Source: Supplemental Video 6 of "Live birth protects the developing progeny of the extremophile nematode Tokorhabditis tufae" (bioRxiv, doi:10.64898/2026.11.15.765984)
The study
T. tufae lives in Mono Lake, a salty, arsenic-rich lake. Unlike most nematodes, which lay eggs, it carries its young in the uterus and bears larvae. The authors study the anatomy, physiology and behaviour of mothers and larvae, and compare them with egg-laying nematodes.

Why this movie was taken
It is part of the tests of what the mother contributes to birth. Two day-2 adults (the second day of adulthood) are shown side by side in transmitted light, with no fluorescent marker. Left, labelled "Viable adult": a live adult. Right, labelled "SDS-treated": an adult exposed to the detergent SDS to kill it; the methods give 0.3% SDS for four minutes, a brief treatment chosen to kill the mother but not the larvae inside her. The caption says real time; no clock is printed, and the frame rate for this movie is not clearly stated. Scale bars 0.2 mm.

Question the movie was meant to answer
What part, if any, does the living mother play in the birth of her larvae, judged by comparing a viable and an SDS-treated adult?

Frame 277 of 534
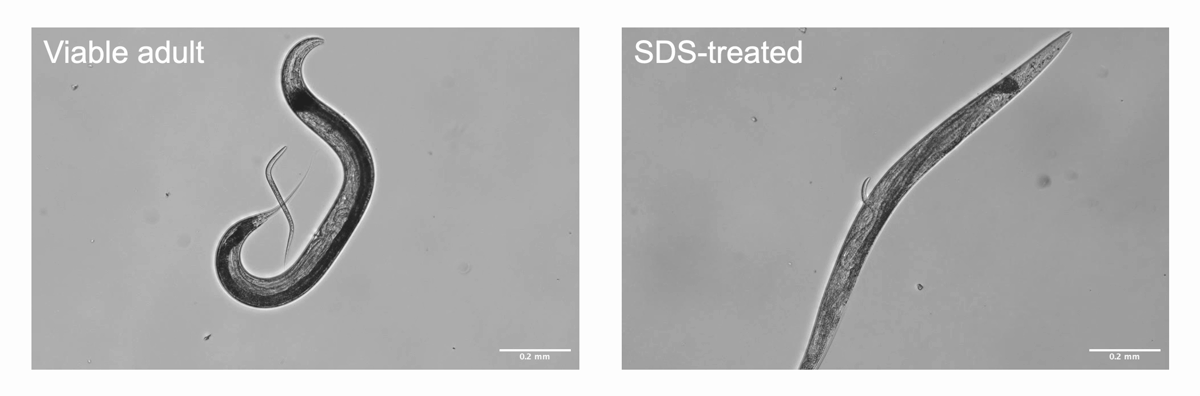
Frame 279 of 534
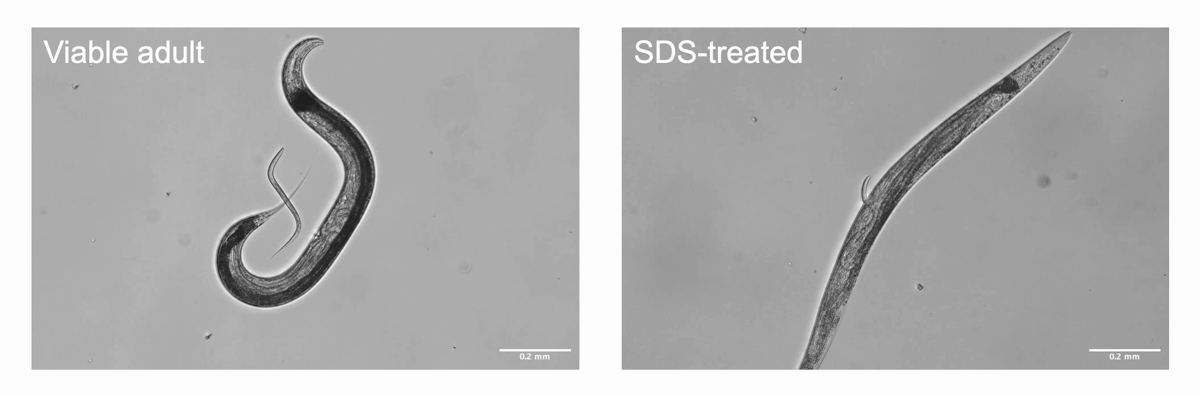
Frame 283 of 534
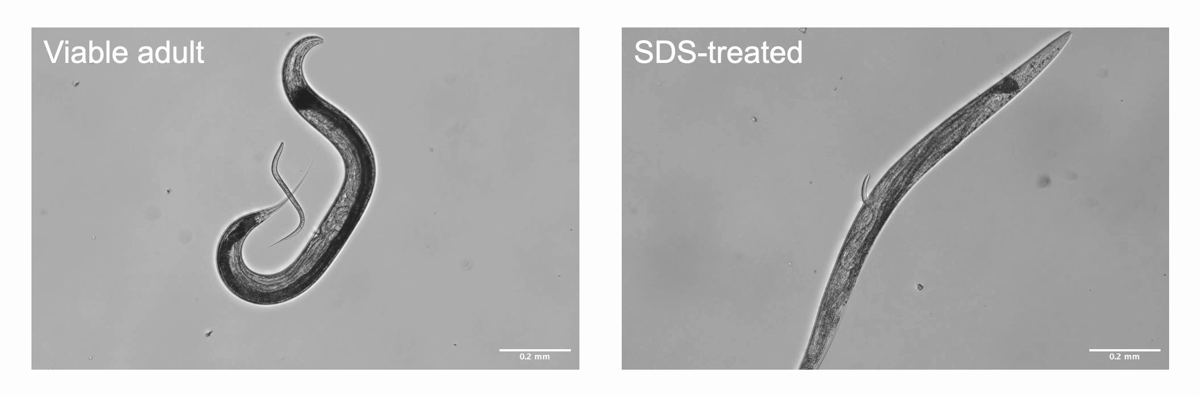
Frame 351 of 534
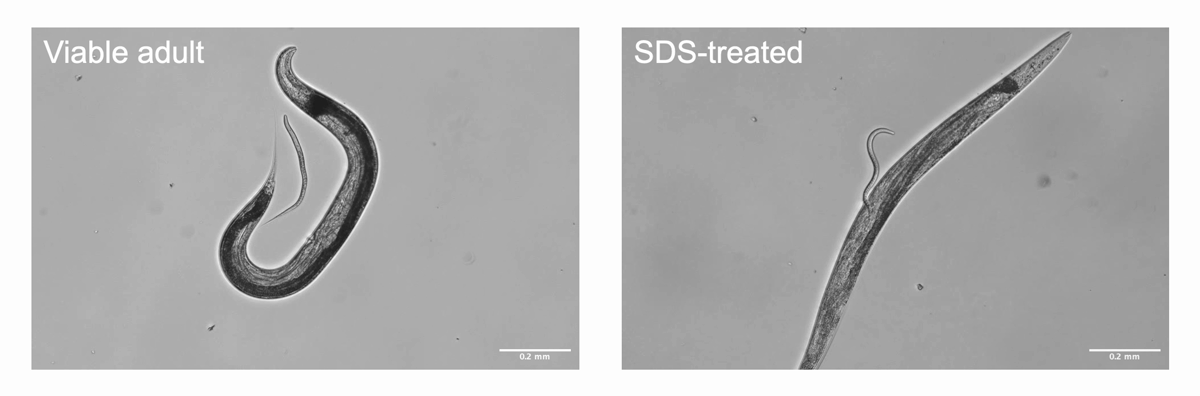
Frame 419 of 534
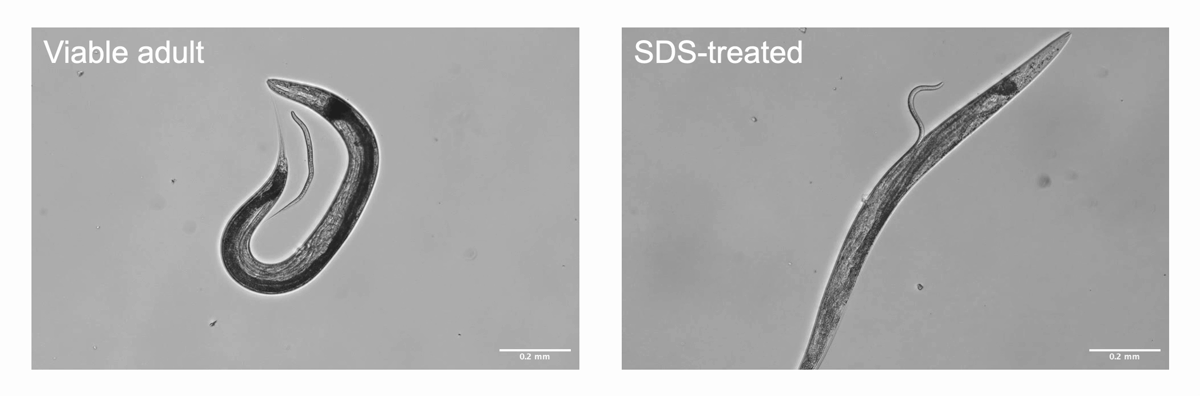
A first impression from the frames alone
The larva from the SDS-treated mother is at least as mobile as the control newborn, which weakens the idea that slow birth came from a weakened larva. Seen: after slipping free at about frame 375, the SDS-side larva passes clear S-shaped bends, flicks its tail and travels about 0.2 mm. The viable mother's newborn bends at once, then gains little ground through frames 288-440. Inference: if SDS had badly weakened the larva, it should crawl worse than the control. The slow emergence may therefore reflect the opening or missing maternal pressure. Caveats: the control newborn is hemmed in by its mother's tail and head, and the SDS larva could have recovered over time.

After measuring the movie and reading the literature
Larva from detergent-killed mother crawls actively
One larva that left a detergent-killed mother crawled off well, moving more than two live-born larvae did just after birth but less than one of those two did later in the open, so it was not badly harmed, though nothing here shows why its exit was slow.

What cannot be tested comes first. There is one larva from one SDS-killed mother, no clock, and no measure of how hard a larva pushes inside the vulva. The cause of its slow exit is therefore open.

What is seen is a larva that moves well. Free at about frame 376, it holds deep S-bends (mean summed bend 214 degrees) and travels about 0.2 mm by frame 530, with one near-stop at 440-470. The background shifts by less than a pixel, so the travel is its own.

The live-born larva beside it covers about 64 um in frames 277-440 after stage drift is removed. It lies in a closing loop of its mother and touches her from about frame 440, when its bending rises close to that of the SDS larva. It is a poor control.

Video 5 gives a second live-born larva. It also lingers, roughly 57 um in 330 frames, and later crosses the open field at about 4.3 um per displayed frame, against a mean of 1.3 for the SDS larva. So the SDS larva outdoes 2 of 2 controls just after release and falls short of 1 of 1 control crawling in the open. Playback rates are unknown and the two panels hold 289 and 183 distinct images, so the last ratio may be anywhere from about 1 to 6.

Best explanation, about 75% likely for this animal: it is an SDS-resistant dauer little harmed by a brief treatment. The paper already implies this. Active dissected larvae were all dauers and 96% of active larvae survive SDS, and the treatment 'spared in utero progeny'. Fig. 6F and Supplemental Fig. 8 plot how often and how fast, in births per hour, killed mothers deliver; they do not plot how long one exit takes.

The first reader's inference is partly supported. Severe weakness is unlikely, but mild or recovering weakness is not excluded. Exits from living wild-type mothers are abrupt in 4 of 4 recordings, which fits a maternal contribution; against that as the sole factor, 1 uncoordinated larva in a living uncoordinated mother also exits slowly.

The nearest paper I opened is the source preprint; what is left is a motility measurement of one larva. Searches showed nothing closer. Many newborns from live and killed mothers, filmed in open space with a clock and related to emergence time, would decide it. As it stands this is what the paper would predict, and of low interest.

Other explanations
1) Mild or recovering weakness of the larva (about 0.25; may coexist). For: slower than the 1 open-field control; its exit is slow at first and then faster. Against: deep bends directly after release, and more movement than 2 of 2 controls at that stage.
2) Display-rate artefact distorting the comparison (about 0.15). For: unequal numbers of distinct images; Methods list 20 or 120 fps without assigning them to this movie. If both panels were filmed at one rate the SDS side is shown about 1.6x slow, favouring the first reader; if it was subsampled, nothing changes. Assuming 30-36 fps playback here, 20-60 fps for Video 5 and up to that 1.6x stretch, the control-to-SDS crawl ratio would be roughly 1 to 6.
3) Lost maternal pressure or tone, or an altered vulva, slows the exit (about 0.5 as a contributor; cause untested here). For: exits from living wild-type mothers are abrupt in 4 of 4 recordings viewed. Against its being the sole factor: 1 of 1 uncoordinated larva in a living uncoordinated mother also exits slowly, but mother and larva are both mutant.

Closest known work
Nearest opened: the source preprint itself. Same: larvae survive SDS and leave a dead mother. Left over: only a per-frame motility measurement of one such larva.
PMC8363662 (opened, passages): T. tufae description, obligate live-bearing, birth rates, and 'bagging' in other nematodes, where larvae leave through the mother's body wall; no birth from SDS-killed mothers in the passages read.
PMC10325857 (opened, passages): embryo growth, viviparity, bagging; nothing on larval movement at birth in the passages read.
PMC8787492, PMC4377276 (not opened, search hits): C. elegans dauers, the first with an SDS-resistance assay. That dauers survive SDS is established knowledge.
Four searches showed no title or opening about newborn motility after SDS killing of the mother.

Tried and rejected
First left-side midlines jumped to the mother's body in frames 485-531; retraced with waypoints. First Video 5 tracker was coarse; redone, still biased where the larva touches the mother. Repeated frames gave distinct-image counts but no clock. Video 1 rejected as a second control: same recording. The earlier claim that the larva is 'as mobile as the control' is rejected as a general statement: it depends on which phase of the control is used. All 40 calls are used, so no missing test could be run at revision.

